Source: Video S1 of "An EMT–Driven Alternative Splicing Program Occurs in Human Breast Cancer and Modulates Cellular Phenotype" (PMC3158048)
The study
The authors use immortalized human mammary epithelial cells (HMLE) to study epithelial-mesenchymal transition (EMT) and alternative splicing. They compare control epithelial cells, cells made mesenchymal by expressing the transcription factor Twist, and Twist cells that also express the splicing factor ESRP1, asking among other things how each moves.

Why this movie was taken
It is the control epithelial line, HMLE/pBP (empty pBabe puro vector, no Twist), in an "in monolayer" migration assay. A few cells were labelled with the whole-cell dye CMFDA (green) and mixed 1:20 with unlabelled cells of the same type in a confluent monolayer, so the dark areas between green cells are expected to hold unlabelled cells. Grey circles mark centroids of tracked fluorescent cells. Coloured lines are single-cell tracks over 12 h from semi-automated tracking in Imaris; whole tracks are already drawn in the first frame. The paper does not explain the line colours. One panel; images every 10 min for 12 h; clock at lower left. No labelled scale bar.

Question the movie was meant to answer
How, and how far, do individual control epithelial cells move within a confluent monolayer over 12 h?

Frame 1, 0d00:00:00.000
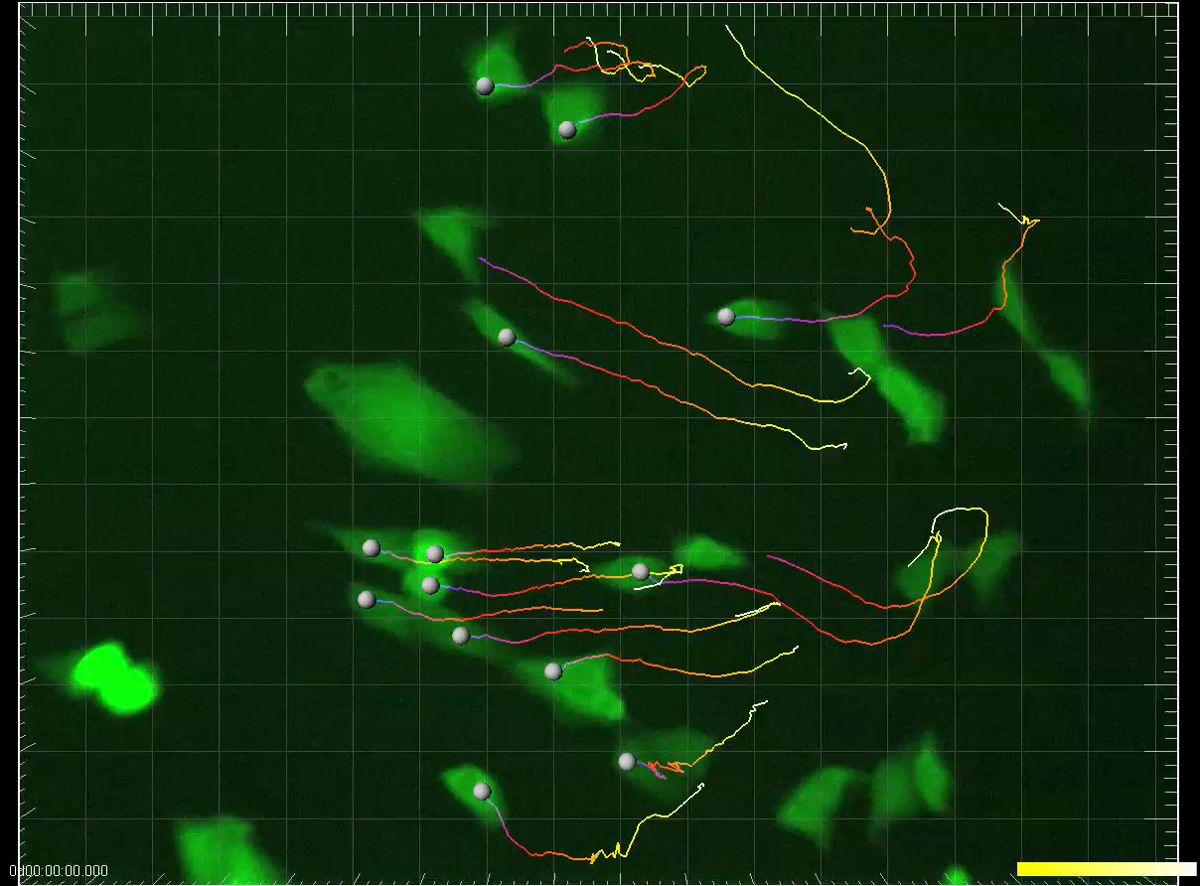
These are human mammary epithelial cells carrying only the empty vector, so without Twist they should keep the epithelial programme. In such sheets, E-cadherin junctions tied to cortical actin typically hold neighbours together, while each cell still crawls with protrusions gripping the substrate beneath. A cell's path therefore reflects both its own motility and the push and pull of its neighbours. CMFDA is trapped throughout the cytoplasm and reveals about one cell in twenty; the dark space between labelled cells is presumably filled with unlabelled ones. The experiment asks whether cells stay put, wander alone or travel together, as a baseline for the Twist cells.

At time zero the labelled cells are well spread but varied: some compact and polygonal, others spindle-like, one exceptionally large. Several touch in pairs or small groups, perhaps as sister cells. One very bright, rounded pair may be recently divided or loosely attached; a still frame cannot tell.

No movement is visible yet, but the pre-drawn tracks forecast it. A cluster of neighbours will follow long, nearly parallel paths in the same direction, suggesting coordinated flow, while other tracks turn, loop or contain short back-and-forth stretches. Motion is thus apparently substantial, and locally aligned rather than uniform across the monolayer.

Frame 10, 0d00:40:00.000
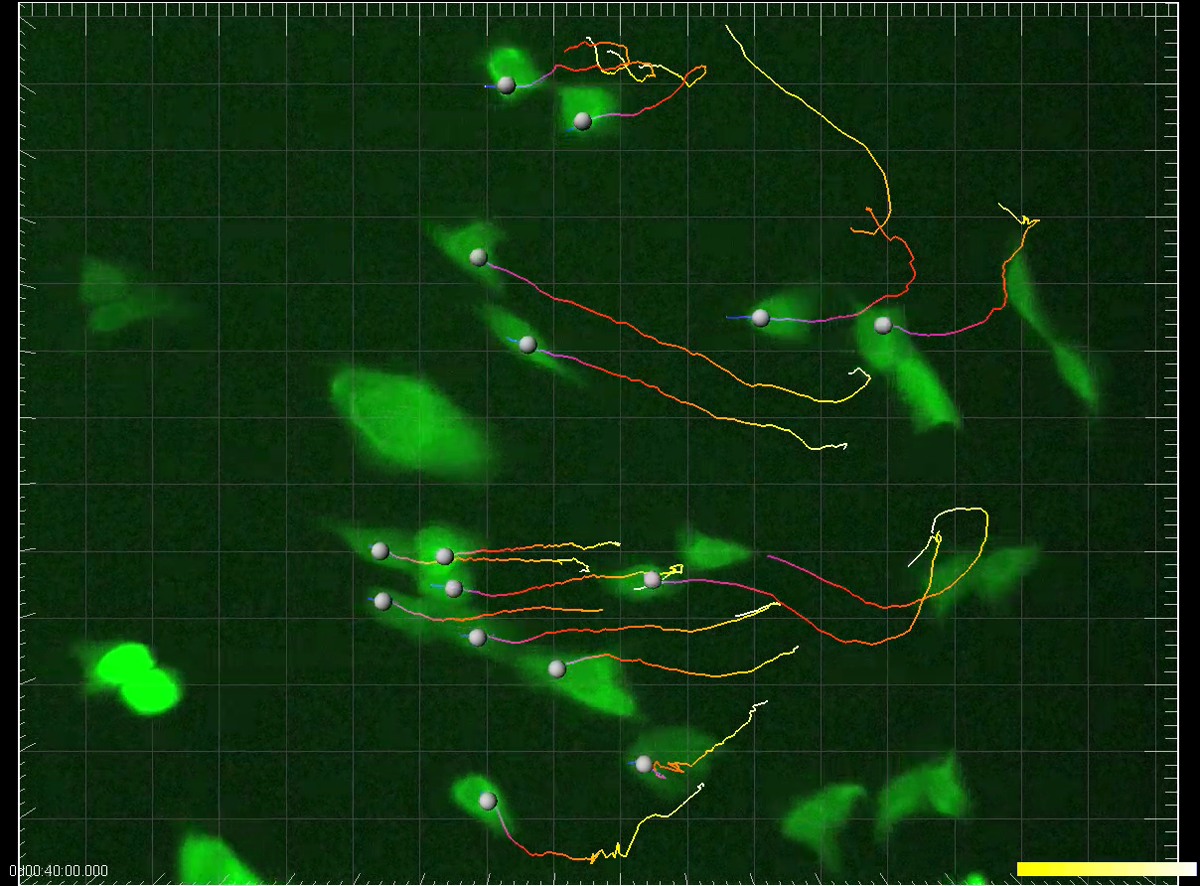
The monolayer is already moving, and most labelled cells shift the same way, toward the side their tracks forecast. The steps are unequal: the lone spindle cell left of the long touching pair advances about half its length in 40 minutes, some cells in the central cluster barely move, and a cell at the lower-left edge does not share the shift. Stage drift alone would move every cell equally, so much of this is real cell motion. Clustered cells remain neighbours, as expected if junctions hold while the sheet flows, though junctions are not visible here.

Individual cells also reshape. The exceptionally large cell draws in both ends and becomes more compact, probably through actomyosin contraction and release of adhesions; a focus change could add to its sharper outline. In the faint pair, one cell extends a thin protrusion in the travel direction, suggesting active crawling rather than passive transport alone. The bright pair stays rounded yet travels along, so it is probably attached to the sheet.

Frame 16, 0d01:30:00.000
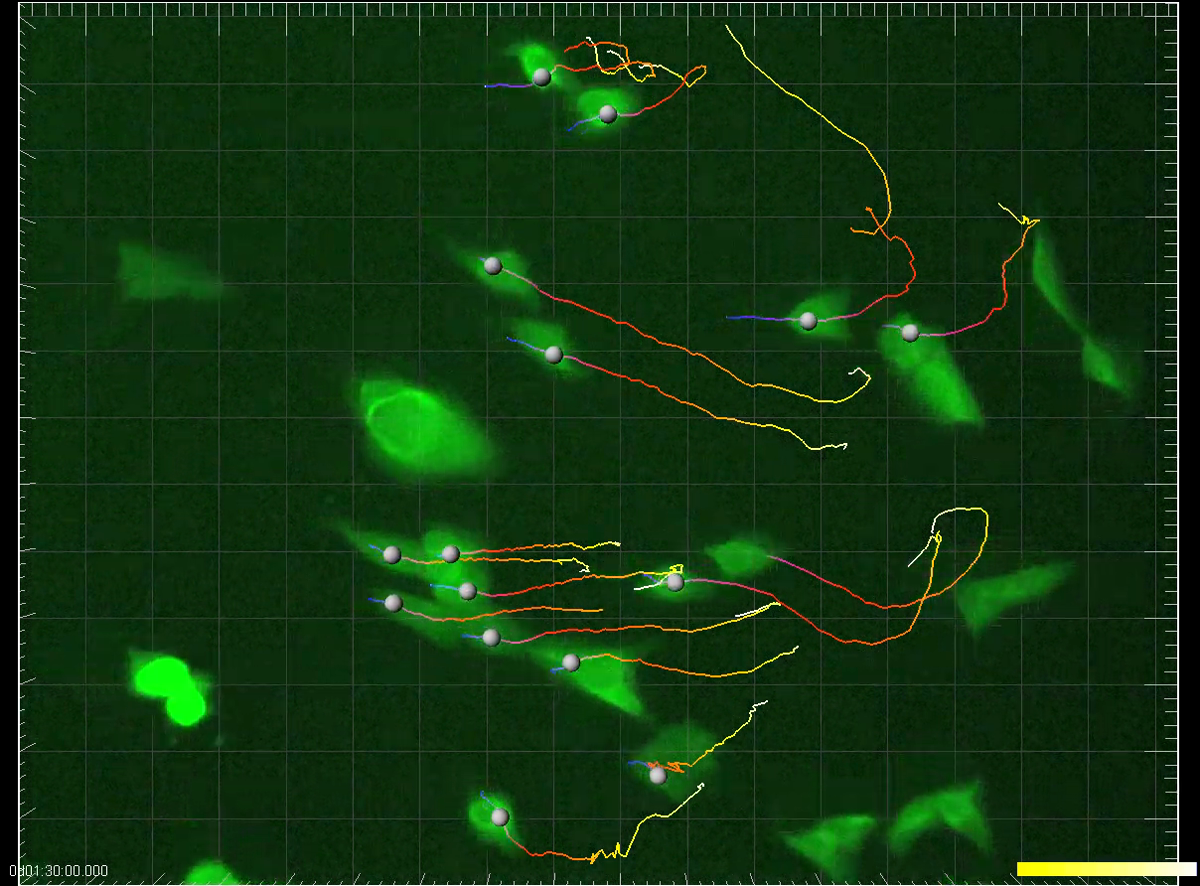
The monolayer keeps flowing the same way but shears internally, because its cells advance at different speeds. The lone spindle cell again moves farthest of the tracked cells and the top pair follows, while the central cluster advances only about a quarter as far and stays together. The bright pair, well behind the cluster, gains on it, so the sheet between them must be compressing or rearranging, perhaps with unlabelled cells slipping past one another. Strong attachments could hold the cluster back, or crowding ahead could slow it. Nearly all tracked cells share one direction, even those far apart, so the flow spans most of the field; the lower-left cell, which heads almost at right angles and has nearly left the view, marks an exception at its edge.

The exceptionally large cell keeps drawing in its rear while its front stays put, so it shortens rather than crawls; the sharpening oval outline inside it may be its nuclear border or a membrane fold. At the right edge, the elongated spindle thins at its waist as both ends shift forward: one stretched cell or two connected cells, which CMFDA cannot distinguish.

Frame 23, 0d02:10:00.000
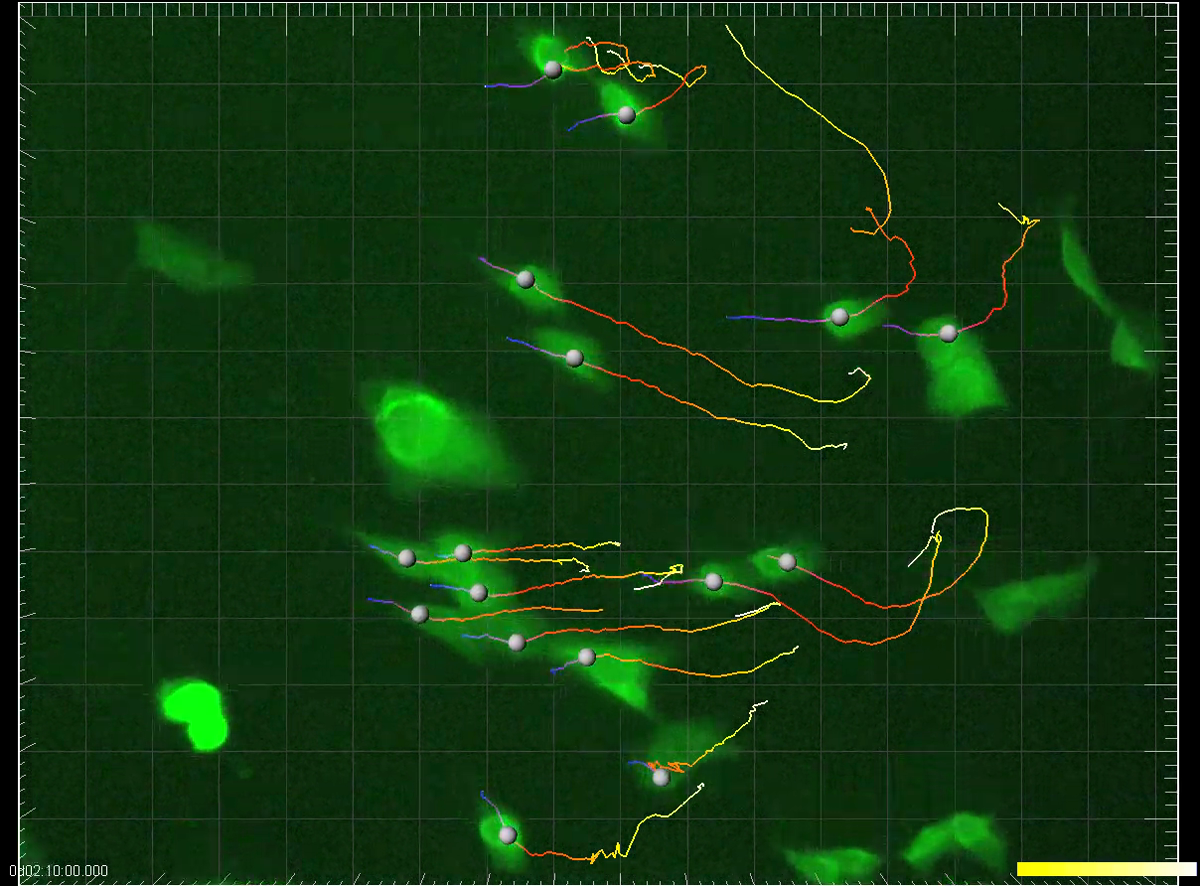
The monolayer keeps flowing, and most tracked cells still share one direction, but its lower margin begins to fan out and the fastest region shifts. The lone spindle cell slows to roughly the pace of its neighbours, while the tracked cell in the touching pair and the lead cells ahead of the cluster now match or outpace it. Speed is therefore not fixed for each cell; probably protrusion, adhesion and local crowding change from moment to moment.

The cluster stays together but shears: two lower members advance about twice as far as the upper ones. Near the lower border, several labelled cells and the bright pair also drift downward, whereas one cell beside them hardly moves. A shared flow thus carries most of the sheet while its edge behaves differently.

The exceptionally large cell now advances at both front and rear, so my earlier "shortens rather than crawls" no longer holds. Its rounder internal outline remains ambiguous. The touching pair's long body shortens and broadens, consistent with contraction or neighbour compression.

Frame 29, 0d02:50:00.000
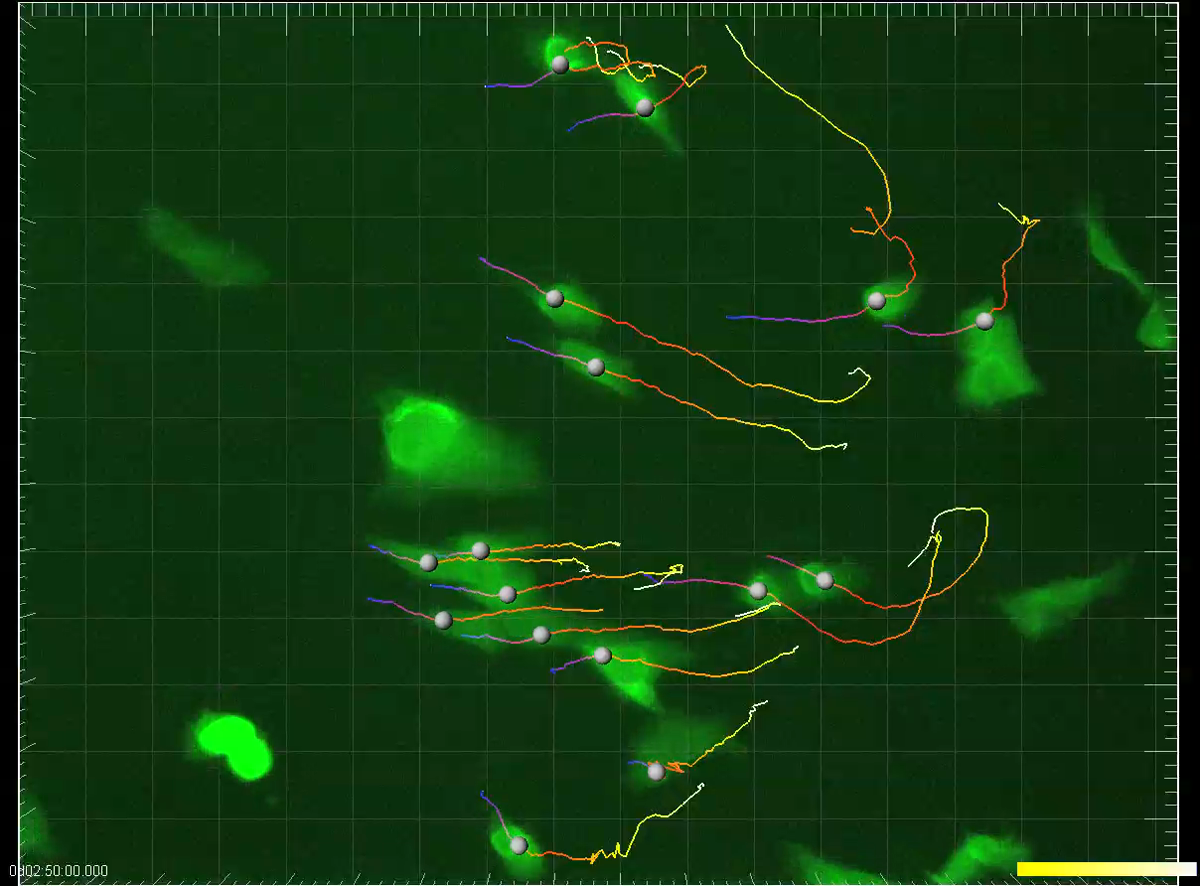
The monolayer keeps flowing, but its leading cells now diverge. The lone spindle cell and the touching pair curve upward together, while the two lead cells ahead of the cluster angle downward at similar speed, so the unlabelled sheet between them must stretch or exchange neighbours. Matched turning in nearby cells suggests shared steering, probably through junctional tension or local crowding.

The cluster advances more evenly, at roughly half the leaders' pace, and stays together, so its earlier internal shear was transient. Just below it, the faint cell hardly moves and its tracked point slips slightly backward, showing that flow can stall within a few cell widths. In the top pair, the front cell stretches out a thin, pointed process.

The bright pair travels as fast as the leaders and rotates, yet remains rounded. In a related human mammary line, MCF10A, daughter cells finish most of their respreading about 20 minutes after anaphase begins (PMC7614879), so recent division now looks less likely than weak adhesion, perhaps with the pair riding on the sheet.

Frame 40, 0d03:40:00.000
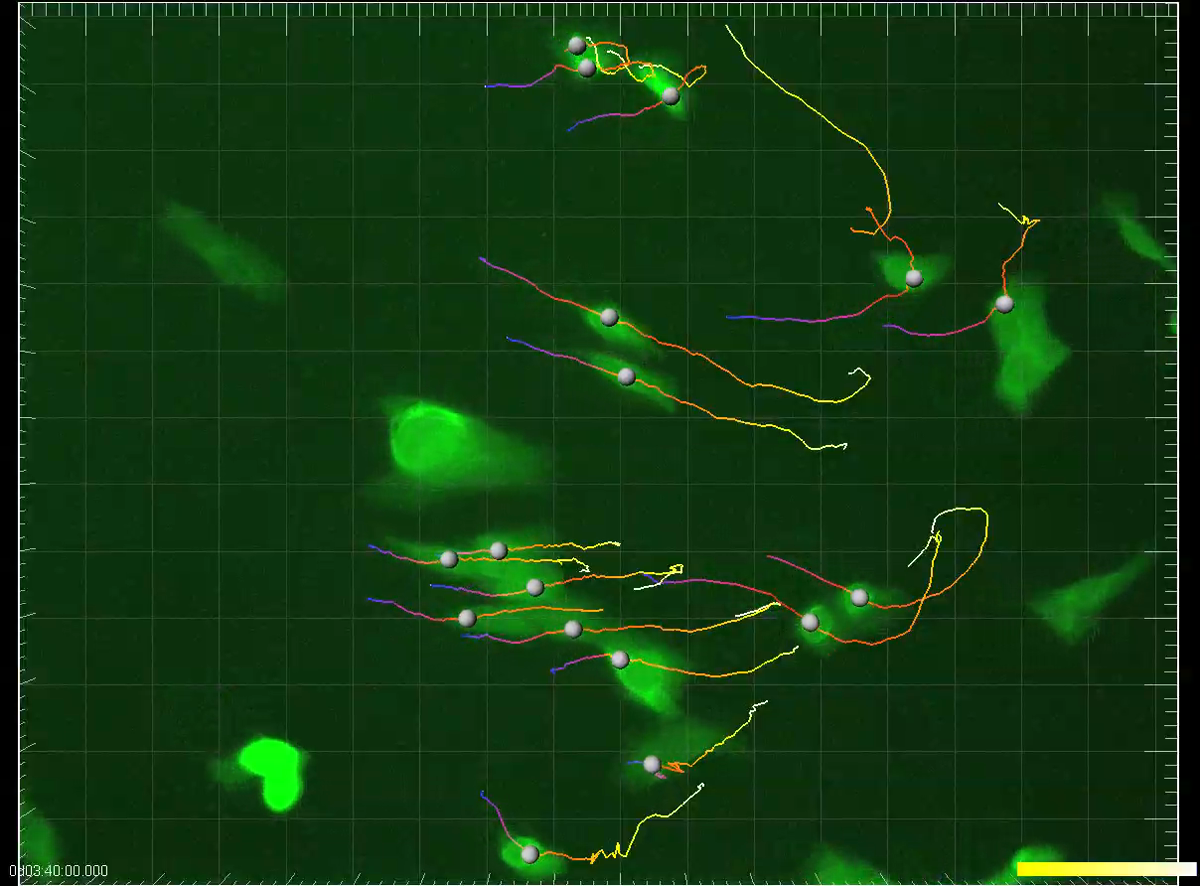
The flow continues, but the monolayer keeps rearranging. The fastest cells are now the upper of the two parallel movers above the cluster, which gains on its partner, and the rear of the two lead cells, which closes on the other. Each covers roughly twice the distance of most cluster cells, which stay together. The faint cell below remains stalled, and the exceptionally large cell barely advances, perhaps slowed by a large adhesive area.

The lone spindle cell broadens from a compact body into a fan while climbing its curved path, suggesting active spreading as it steers. Its touching neighbour climbs too and re-elongates, so its earlier shortening was reversible.

In the top pair, the compact rear cell gains a second tracked centroid about halfway through the interval. It may have divided, since dividing epithelial cells round up first, but no clear mitosis is visible, and one cell split by the tracking software, or two overlapping cells, could look the same.

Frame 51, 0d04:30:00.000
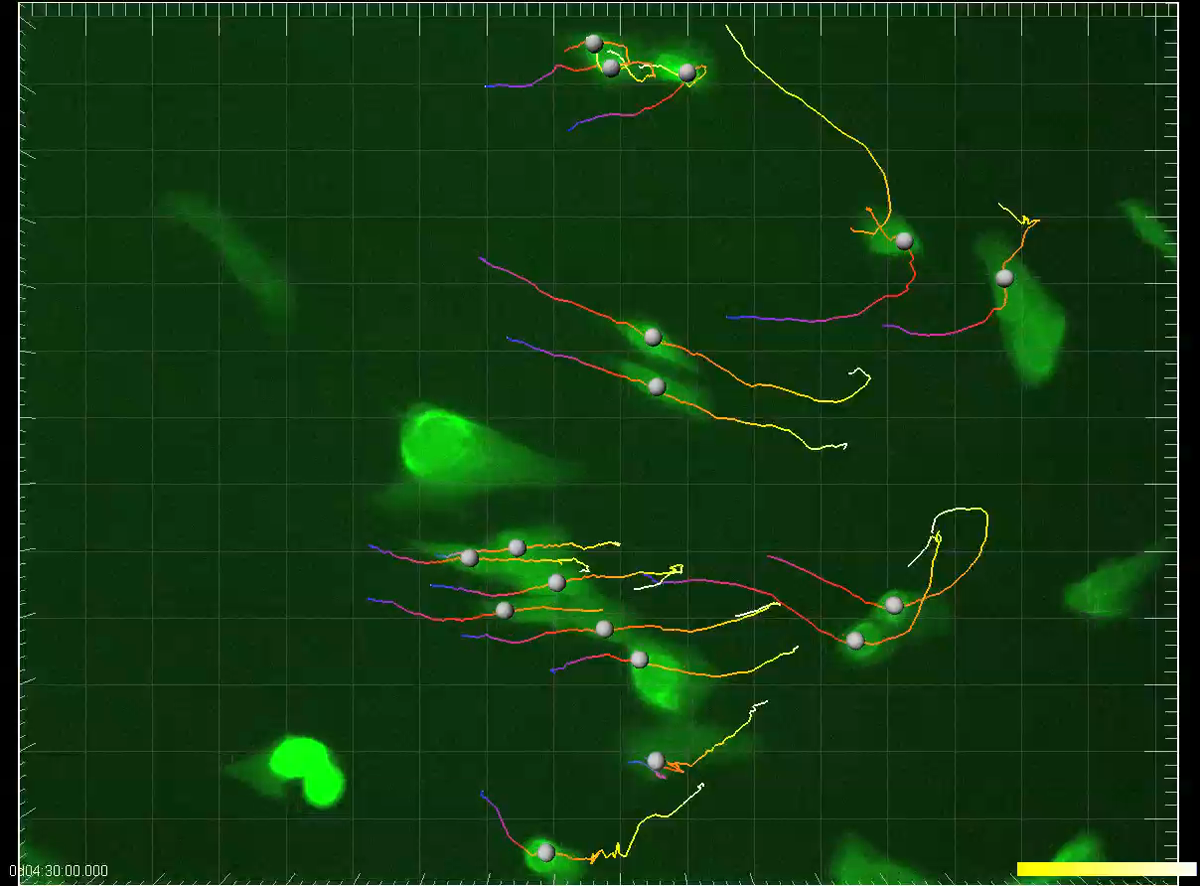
The monolayer keeps flowing, but its upper front turns while the middle and lower cells continue forward. The lone spindle cell loses its fan shape, becoming compact as it climbs and begins to drift backward; its touching neighbour climbs too and narrows. They still steer alike, so a shared local cue such as neighbour tension or crowding remains plausible, and the fan was transient spreading.

The upper parallel mover nearly draws level with its partner, and the rear lead cell again gains on the other. Shear also returns within the cluster: two lower members advance almost twice as far as the rest, yet all stay together, consistent with neighbours sliding without detaching. The faint cell below remains stalled.

The exceptionally large cell extends its tapered front further than its rear advances, suggesting protrusion outpaces rear release. The bright pair keeps rotating and travelling with a dim, flat area behind it, either its own attached part or a neighbour. The top pair's two close centroids move together, leaving division unresolved.

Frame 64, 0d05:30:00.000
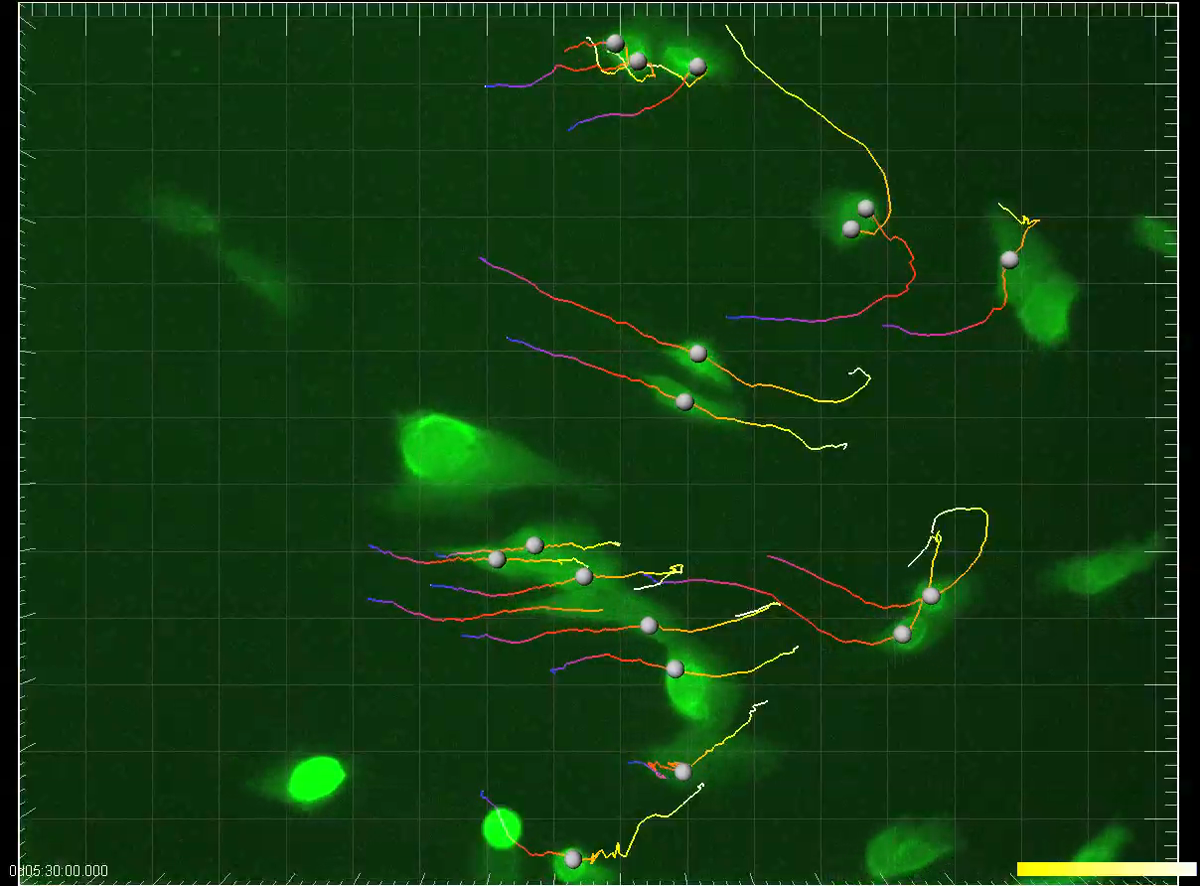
The bright pair comes apart, showing two separable cells whose link was weaker than the forces on it. Between 4 h 50 and 5 h one shifts away, then in the next ten minutes it jumps nearly three of its own diameters, roughly twenty times the usual step of the tracked cells, and keeps outpacing them. Its dim, flat patch lies ahead at first but swings round to its underside by 5 h 30, so it is not a steady leading edge. A jump this fast by a rounded body suggests a loosely held cell being displaced more than one crawling, though the force is not visible. Its partner hardly moves.

The monolayer beneath still flows. The upper parallel mover passes its partner, the lower cluster again outpaces the upper, and the two lead cells turn upward together. The faint cell below the cluster ends its stall and moves forward, so the block was temporary.

The lone spindle cell, now compact and drifting backward, gains a second centroid at 5 h 20. Division is possible, but without visible mitosis a tracking split is too. One cluster member loses its centroid while dye remains there, so this is probably a tracking gap, not cell loss.

